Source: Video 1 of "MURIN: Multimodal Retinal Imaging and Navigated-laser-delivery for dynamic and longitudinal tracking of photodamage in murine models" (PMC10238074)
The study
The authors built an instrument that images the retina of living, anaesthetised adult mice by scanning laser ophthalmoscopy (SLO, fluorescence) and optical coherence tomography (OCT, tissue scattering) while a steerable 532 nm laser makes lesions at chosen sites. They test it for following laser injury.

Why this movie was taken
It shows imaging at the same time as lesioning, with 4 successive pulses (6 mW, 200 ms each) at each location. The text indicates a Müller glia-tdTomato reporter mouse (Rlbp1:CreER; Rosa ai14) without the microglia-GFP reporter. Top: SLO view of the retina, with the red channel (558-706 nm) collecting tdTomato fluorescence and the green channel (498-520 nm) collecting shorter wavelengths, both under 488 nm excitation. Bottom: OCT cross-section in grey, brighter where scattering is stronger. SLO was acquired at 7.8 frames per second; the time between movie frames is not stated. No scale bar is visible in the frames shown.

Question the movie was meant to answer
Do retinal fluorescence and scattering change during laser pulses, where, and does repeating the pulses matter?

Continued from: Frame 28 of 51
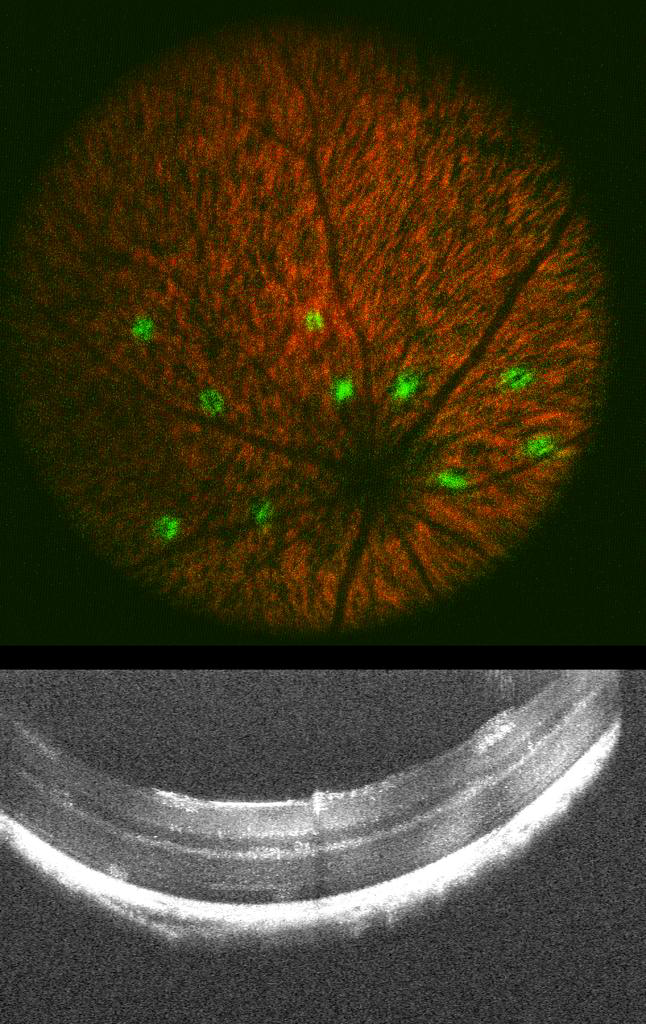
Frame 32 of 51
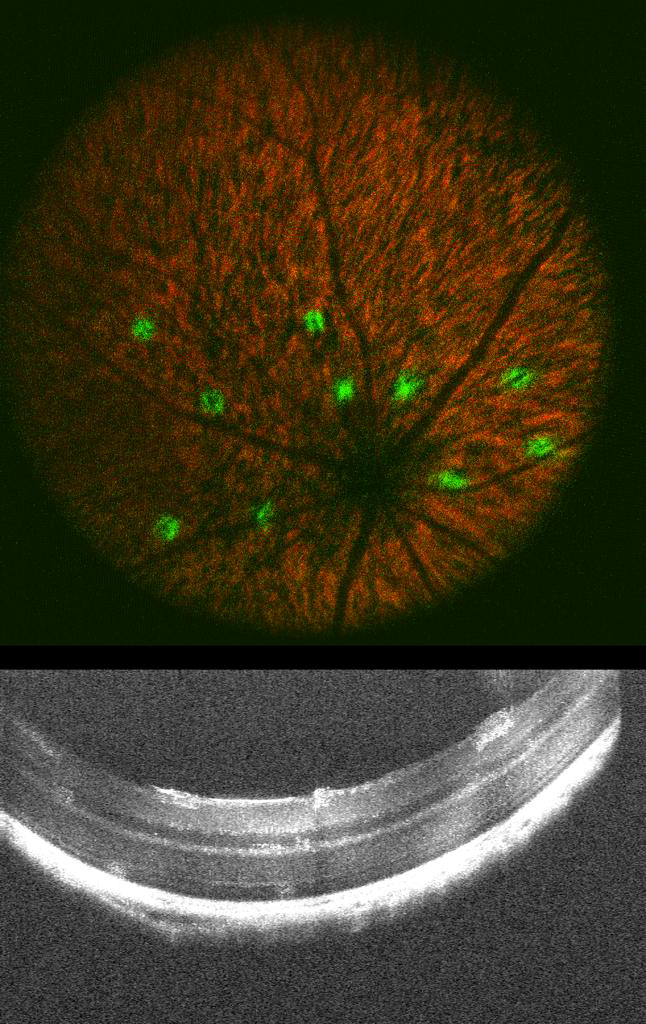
The second injury persists and is already being added to by a second pulse that never lit the target during its scan. Müller glia across the disc brightened weakly in frames 29-30, and those in the peripheral retina did so in frames 31-32; between them the scan crossed the target in the dark. The bright halo is gone by frame 29, and the tenth patch emits mostly at short wavelengths, so its earlier red emission was mostly a trace of 532 nm-excited glia. Red emission at the target is now over a third below its level before the laser, against almost none lost in surrounding glia, while short-wavelength signal has risen by roughly a quarter since frame 28. This again fits photoconversion of the glial reporter.

The patch shows a dim gap between two brighter bars, somewhat like the older rings. Slow clearance by cells is therefore not needed to make that pattern; destruction where heating peaked, or overlying glia or axon bundles masking the middle, could. The resemblance also means the eight "older" patches could be only minutes old.

In cross-section, the second focus, between the pigment epithelium and the thin line above it, is stronger than in frames 26-29, supporting further outer-segment disruption. The first focus persists, and the inner layers remain continuous.

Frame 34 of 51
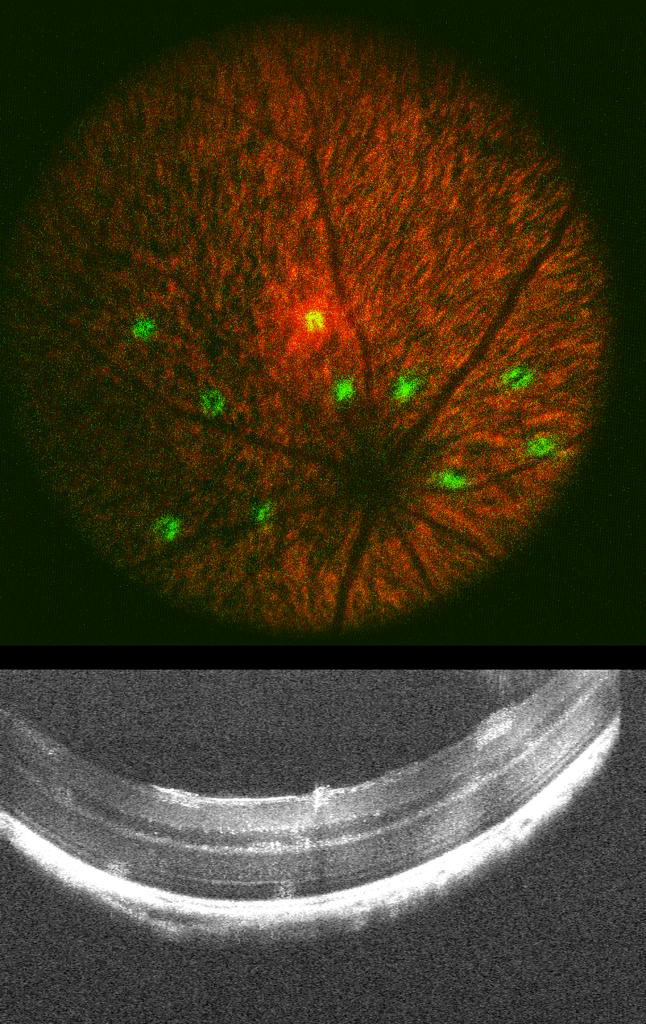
The laser is striking the second site again, in its third pulse counting the one that fell while the scan was elsewhere. Müller glia around the tenth patch glow in the tdTomato channel, most strongly close to the patch, and red emission also rises within the core. Some emission excited by 532 nm light therefore remains over the injury, probably unconverted tdTomato, although altered outer-retinal material could also contribute.

The core's short-wavelength pattern keeps its dim gap while the red signal surges, which again favours a lasting tissue change over laser leakage. Its signal is higher than after the first exposure, so the second pulse left an added photochemical effect.

In cross-section, the second focus above the pigment epithelium looks slightly broader and brighter than when it first appeared, probably from further outer-segment disruption. A bright streak beside the vessel now stands out more through the inner layers. It was faintly present before this exposure, so it is more likely a descending vessel or slight section shift than new injury. The first site is unchanged.

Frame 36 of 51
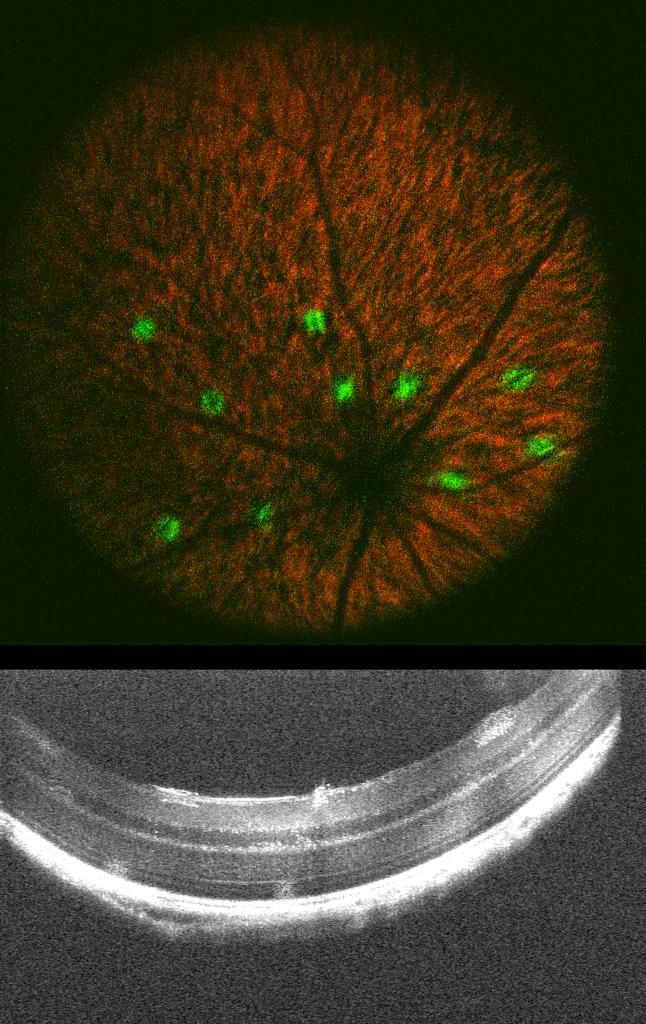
The third pulse at this site has ended, and the injury it leaves behind is still small and confined to the outer retina. Müller glial tdTomato fades through one intermediate frame, a blend of lit and unlit scans, and then settles near the surrounding level except at the target, where it stays nearly two fifths below its starting level. The core's bright red emission during the pulse disappears with the light, so it was not a lasting new product.

The tenth short-wavelength patch is larger and fuller than after the first exposure, with its dim gap between two brighter bars. Its signal is now about half as much again as in frame 28, while older patches have not changed, so further doses have probably converted more fluorophore and extended the margin.

In cross-section, the second focus stands out as a compact scattering spot just inside the pigment epithelium, nearly twice as contrasted as when it first appeared, consistent with more disruption of outer segments. The first focus persists. The streak beside the vessel has faded again, supporting a shift of the section or vessel-related scattering rather than inner-retinal injury.

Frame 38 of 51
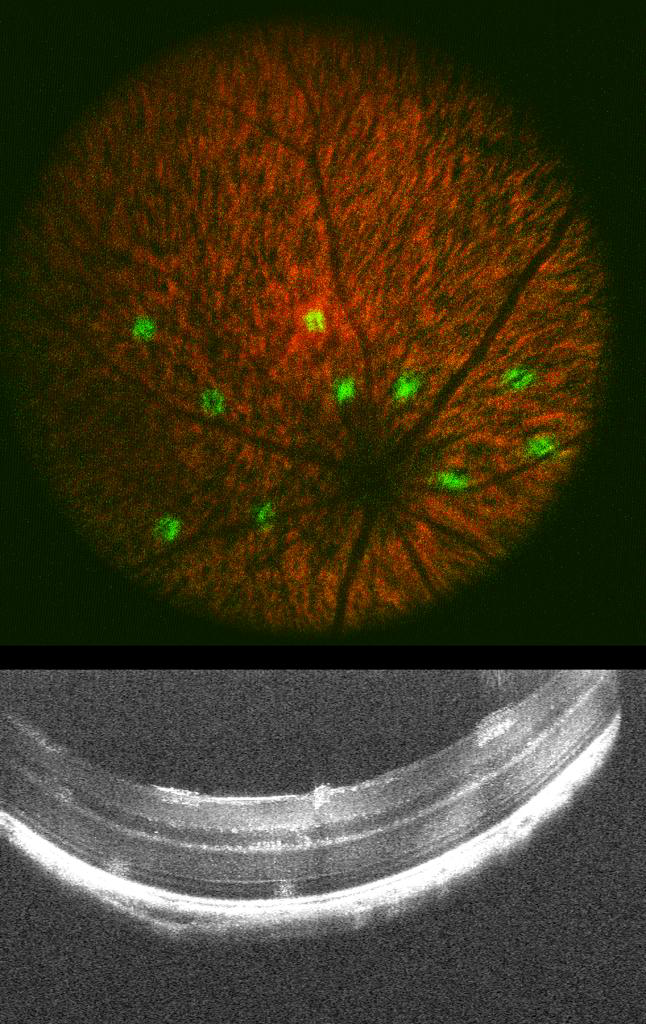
The laser has reached the second site again, in its fourth pulse, after a clearly dark interval. Müller glia around the tenth patch brighten again in the tdTomato channel, and red emission returns over its core. The earlier exposures have therefore not abolished emission excited by 532 nm light, so some unconverted reporter in the overlying glia probably survives. The glow is modest, perhaps because this frame blends lit and unlit scans, so it cannot be read as bleaching.

The patch kept its fuller outline and dim gap in the dark frame and keeps them now. Overlapping red light is thus less likely to explain its enlargement. A cumulative photochemical change over the earlier pulses is well supported, but this pulse has not yet added a visible step.

In cross-section, both outer-retinal foci stay compact just inside the pigment epithelium. The streak near the vessel is faintly clearer again; that recurrence during illumination could be coincidental section shift, and the inner layers remain continuous.

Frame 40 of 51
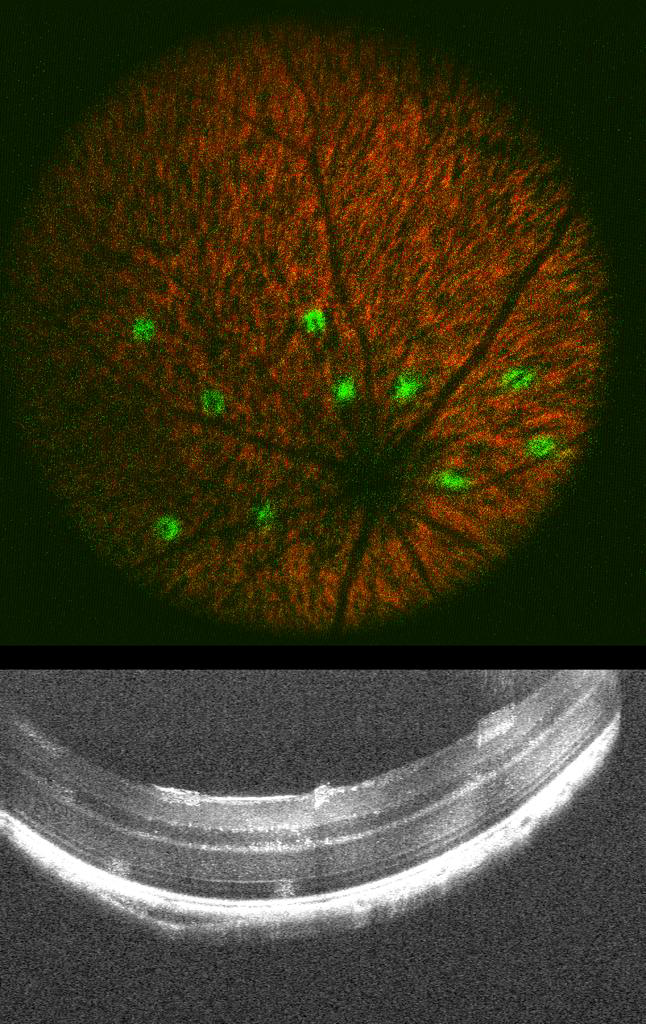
The fourth pulse has ended, and its injury remains confined to the outer retina. Müller glial tdTomato around the tenth patch strengthened slightly before falling to its surroundings in a single frame, taking the core's bright red emission with it. This supports reading the weaker early glow as a blended scan rather than bleaching. The surrounding glia keep their reporter, but at the target a dark spot remains, about two fifths below the starting level.

The patch emits mostly at short wavelengths. It looks a little rounder and more strongly lit, and its signal has risen by several per cent across this pulse, much less than the earlier doses added. This scan is grainier, and the loss of overlapping red light exaggerates the contrast, but the rise over the whole series is well beyond the variation of the older patches. The convertible fluorophore within the beam may be running out, which is a guess.

In cross-section, the second focus stays compact above the pigment epithelium and about twice as contrasted as at its first appearance, consistent with lasting outer-segment disruption, and the first persists. The streak near the vessel has faded as the vessel's profile changed, favouring a section shift over inner-retinal injury.

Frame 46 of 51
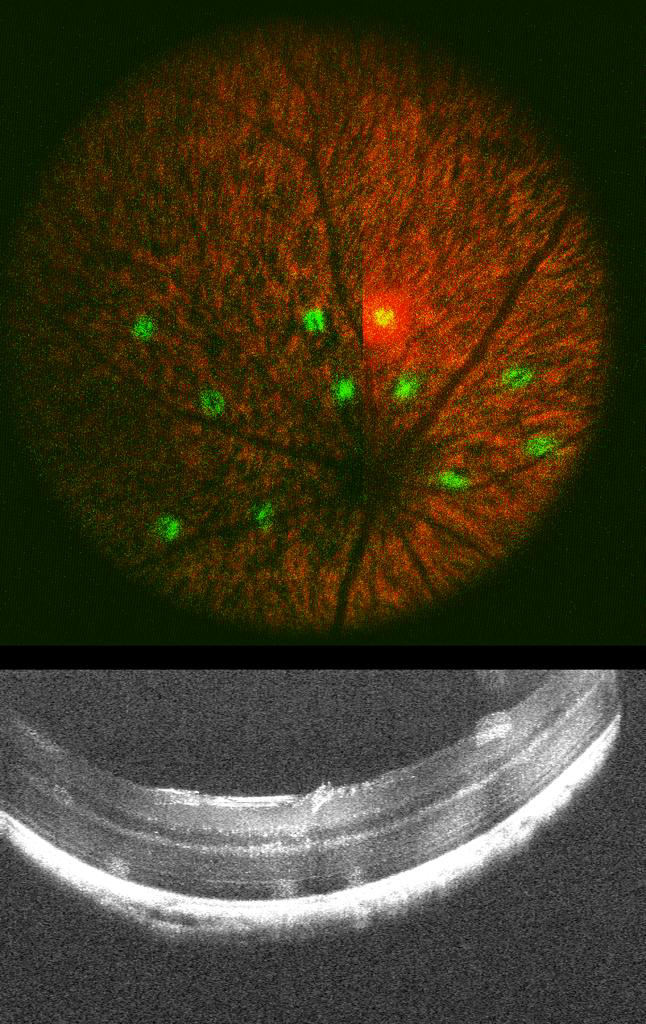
The laser has moved to a third target, across the vessel from the second site, and has already injured the outer retina there. An eleventh short-wavelength patch emerged faintly, was distinct one frame later, and persisted without a tdTomato flare at the target. The tissue fluorescence therefore does not depend on laser light being present during the scan, which strongly supports altered molecules over leakage. In frames 42-44, glia on the far side of the vessel looked redder, so the first pulse ended before the scan reached the target. Red emission at the target meanwhile dropped by over a third as the patch appeared, a third instance of the paired loss and gain that suggests photoconversion of tdTomato.

Müller glia around the patch now glow up to a straight edge, during a second pulse, and red emission over the core again suggests that some reporter remains. Short-wavelength signal keeps rising.

In cross-section, a third scattering focus appeared with the patch just inside the pigment epithelium, consistent with rapid outer-segment disruption. Inner layers remain continuous, and both earlier foci persist.

The second site, no longer targeted, shows no further stepwise brightening, which separates the effect of repeated pulses from simple passage of time.

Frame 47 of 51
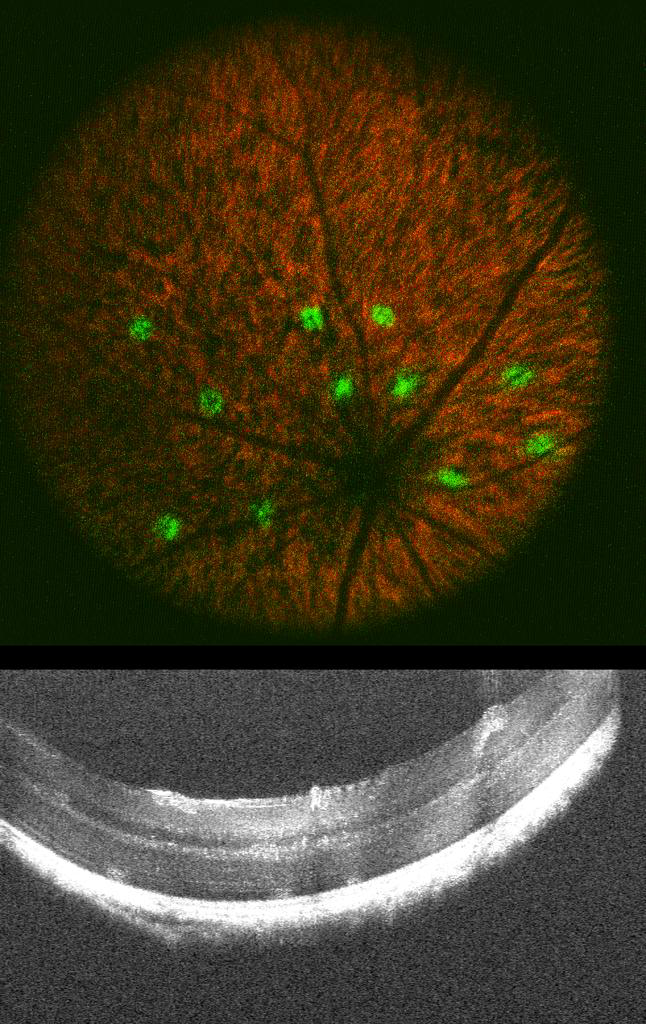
The second visible exposure at the third site has ended, and it leaves a lasting but local fluorescent change. Müller glial tdTomato around the eleventh patch falls near the surrounding level within one frame, so reporter in the neighbouring glia survives. The core loses most of its red emission and is left slightly dimmer in red than the tissue around it, despite a trace of laser light still blended into this frame, but it keeps its short-wavelength signal. This separates 532 nm-driven emission from the persistent photoproduct.

The patch is larger and brighter than after the first exposure, by more than the older patches vary, and fairly evenly filled, without the tenth patch's obvious dim gap. More photoproduct has probably formed. If a dim centre marks peak heating, this site may have heated less, perhaps through differences in focus or pigment.

In cross-section, all three outer-retinal foci look fainter and flatter. Both vessel profiles on the inner surface also changed shape, so the section probably shifted slightly with the eye; this is not evidence of recovery. The inner layers remain continuous.

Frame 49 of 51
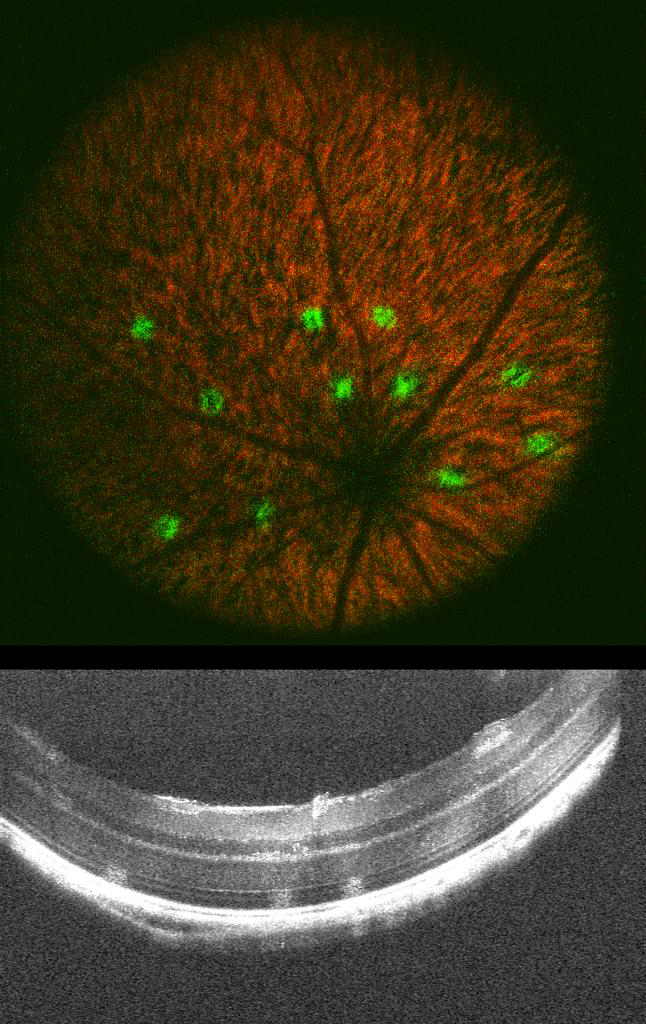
The retina passes through a short dark interval, and all three injuries made in this movie outlast their laser exposures. In frame 48 the Müller glia around the eleventh short-wavelength patch are back at resting tdTomato emission, with a spot at the patch itself at about half its starting level; by frame 49 a weak glow suggests the next pulse is beginning to blend in. The patch keeps roughly its size and brightness, so the photoproduct neither fades nor spreads without light.

In cross-section, all three foci are distinct again within one frame and stay so, confirming that their fading was a scan effect rather than recovery. The third is now about half as contrasted again as after its first exposure, so the second pulse probably disrupted more outer segments. The sharper scan shows the second and third foci filling the space between the pigment epithelium and the probable external limiting membrane, where photoreceptor segments lie. The membrane is obscured at these foci but continuous between them, and the inner layers remain intact. A streak of scattering below the pigment epithelium under the third focus was already there at the start of the movie, so it is choroidal structure and not damage.

The outer bands run continuously beneath the older haze, so earlier injury there is less likely; beam angle could explain it.

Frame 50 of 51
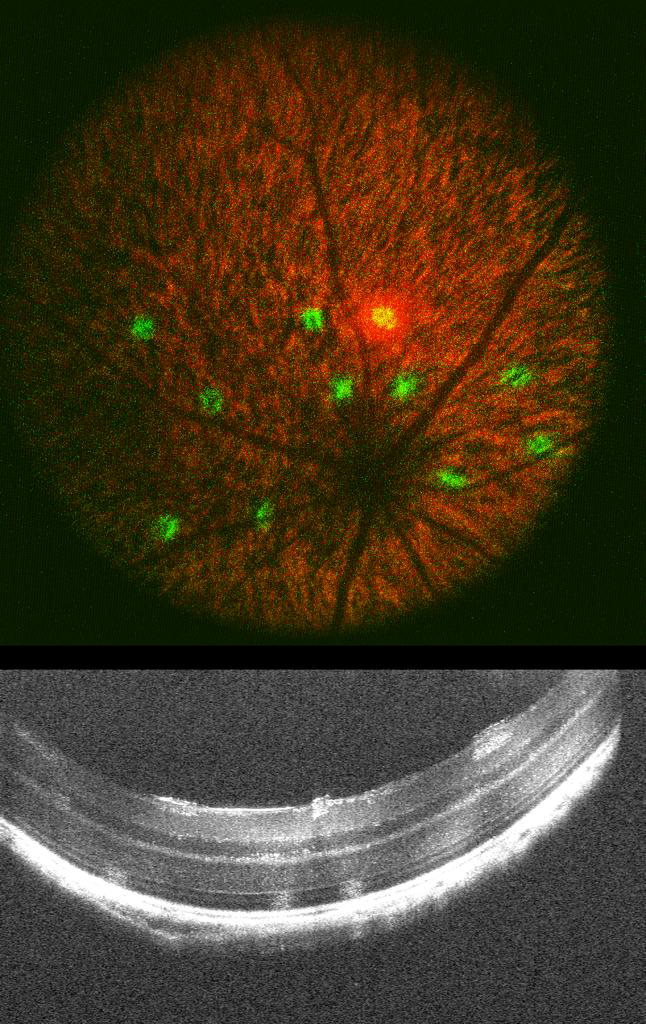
The laser is striking the third site again, in its third visible exposure, and the established injury shows no clear further step. Müller glia around the eleventh patch flare in the tdTomato channel as a complete, rounded halo that fades with distance, as expected if focused 532 nm light scatters into neighbouring glia. The absence of the earlier straight edge supports reading that edge as scan timing rather than a tissue boundary.

Red emission returns strongly over the core, so something there can still be excited after two exposures. That is probably surviving reporter in the overlying glia, though it does not show those cells are healthy. The short-wavelength patch keeps about its previous size, so any extra photoproduct is too small to see beneath the flare.

In cross-section, the second and third outer-retinal foci remain distinct, and the first is fainter but within its usual variation. Inner layers remain continuous, so even during illumination the visible scattering change stays near the photoreceptor segments.

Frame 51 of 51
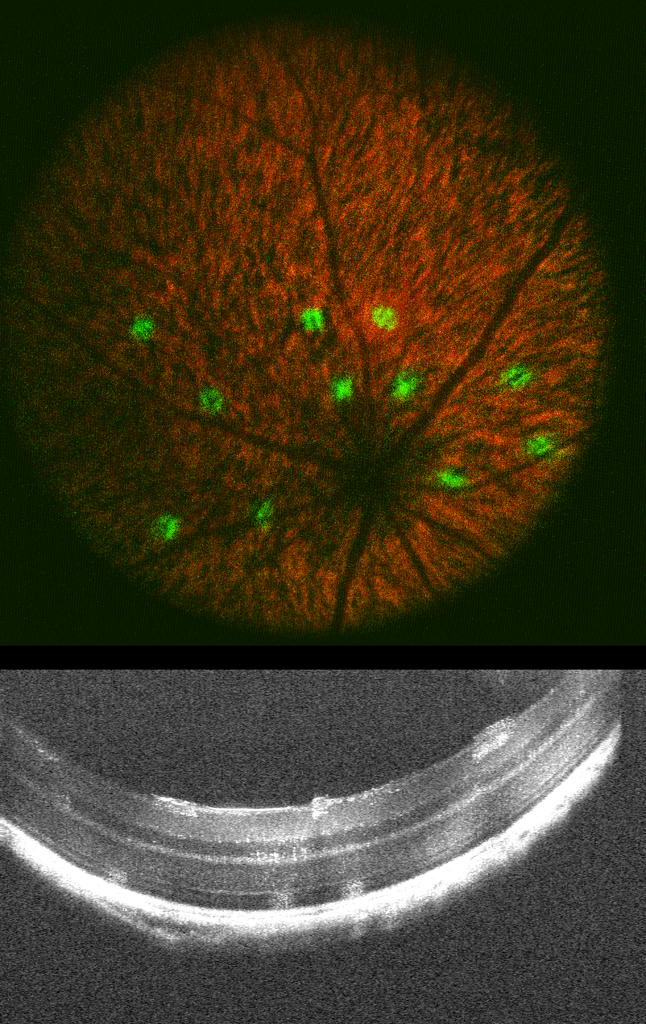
The third visible exposure at the third site is ending, and the injury stays at about its previous size. Müller glial tdTomato has fallen steeply, and only a faint halo and a slight red tint over the core remain. This resembles the blended lit and unlit scans that followed earlier pulses, so it is probably residual 532 nm excitation rather than a lasting product. The eleventh short-wavelength patch persists, mottled but without a clear dim centre, and the surrounding glia keep their reporter.

In cross-section, the second and third foci remain between the pigment epithelium and the external limiting membrane, with the first fainter, beneath continuous inner layers.

Across the movie, each site gained lasting fluorescence and outer-retinal scattering with its first exposure, and both then built up over later ones to roughly one and a half to two times that first step, with the fluorescence gains flattening at the end. Red emission fell where short-wavelength emission rose, which suggests photoconversion of tdTomato in the exposed glia, while heat from melanin probably drives the scattering change. Cell death, inflammation and glial reaction would need longer follow-up, and the movie ends before a fourth exposure is visible here.

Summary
In this living retina, Müller glia carry tdTomato through most of the retinal depth, while pigment epithelial melanin behind the photoreceptors probably absorbs most of the 532 nm light and heats its neighbours. Eight fluorescent patches, probably earlier lesions, were present at the start, and frames 1-8 gave a quiet baseline. Times are frame numbers, because the interval is not stated; neighbouring movie frames blend the same fluorescence scans.

The first site received four pulses, seen at about frames 10-12, 15-16, 18-20 and 22-23. Its scattering focus was already present at frame 9, and a lasting short-wavelength patch by frame 13. The second site also received four (about frames 26-28, 29-32, 33-35 and 38-39), the second of them while the scan was away from the target. The third received three before the movie ended (about frames 41-44, 45-47 and 49-51).

During exposures, Müller glial tdTomato flared widely and then fell back, probably through direct 532 nm excitation. Afterwards each target kept a short-wavelength patch, a local loss of red emission and a focus of outer-retinal scattering, while the inner layers stayed continuous.

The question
Fluorescence and scattering clearly change with the pulses. The red-channel flare is transient and spreads beyond the target (frames 11, 27, 50). Short-wavelength patches persist at all three targets, where red emission between pulses falls by about 40 to 50 per cent (frames 25, 40, 48). Scattering rises locally between the pigment epithelium and the probable external limiting membrane (frames 17, 40, 49), without visible inner-retinal disruption. Other work in mice also found focal outer-retinal hyperreflection with a spared inner retina, within 30 minutes of 488 nm laser injury (PMC11160676).

Repetition does matter here. The first pulse made the largest single fluorescence step, but later pulses raised the short-wavelength signal to about 1.9, 1.6 and 1.6 times its first level at the three sites, while older patches stayed constant and the second site stopped its stepwise rise once the laser moved on. Scattering contrast also grew, roughly doubling at the second site and rising by about half at the third. Scan noise and eye movements make single steps uncertain, and there were only three sites and no single-pulse controls.

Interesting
First, red emission fell exactly where short-wavelength emission rose, which suggests photoconversion of tdTomato in the exposed Müller glia. The authors' companion movie of larger patches, titled photoconversion, shows the same exchange. I am fairly confident of the exchange and moderately so of its cause; bleaching plus heat-altered flavins or pigment, or scattered 488 nm light, could contribute. Reporter-negative mice, emission spectra and fluorescence lifetime would separate these.

Second, red emission returned over injured cores during later exposures (frames 34, 38, 50). Some unconverted reporter probably remains above damaged photoreceptors, although this does not show that the glia survive. Viability dyes and days of follow-up would test it.

Third, the second site's patch has a dim gap between two bars, resembling some older patches. Peak heating may destroy the fluorophore, or overlying tissue may mask it. I am moderately sure of the pattern but not its cause. Grading pulse energy and matching patches to histology would test this, and albino mice would test whether scattering needs melanin while the fluorescence change does not.

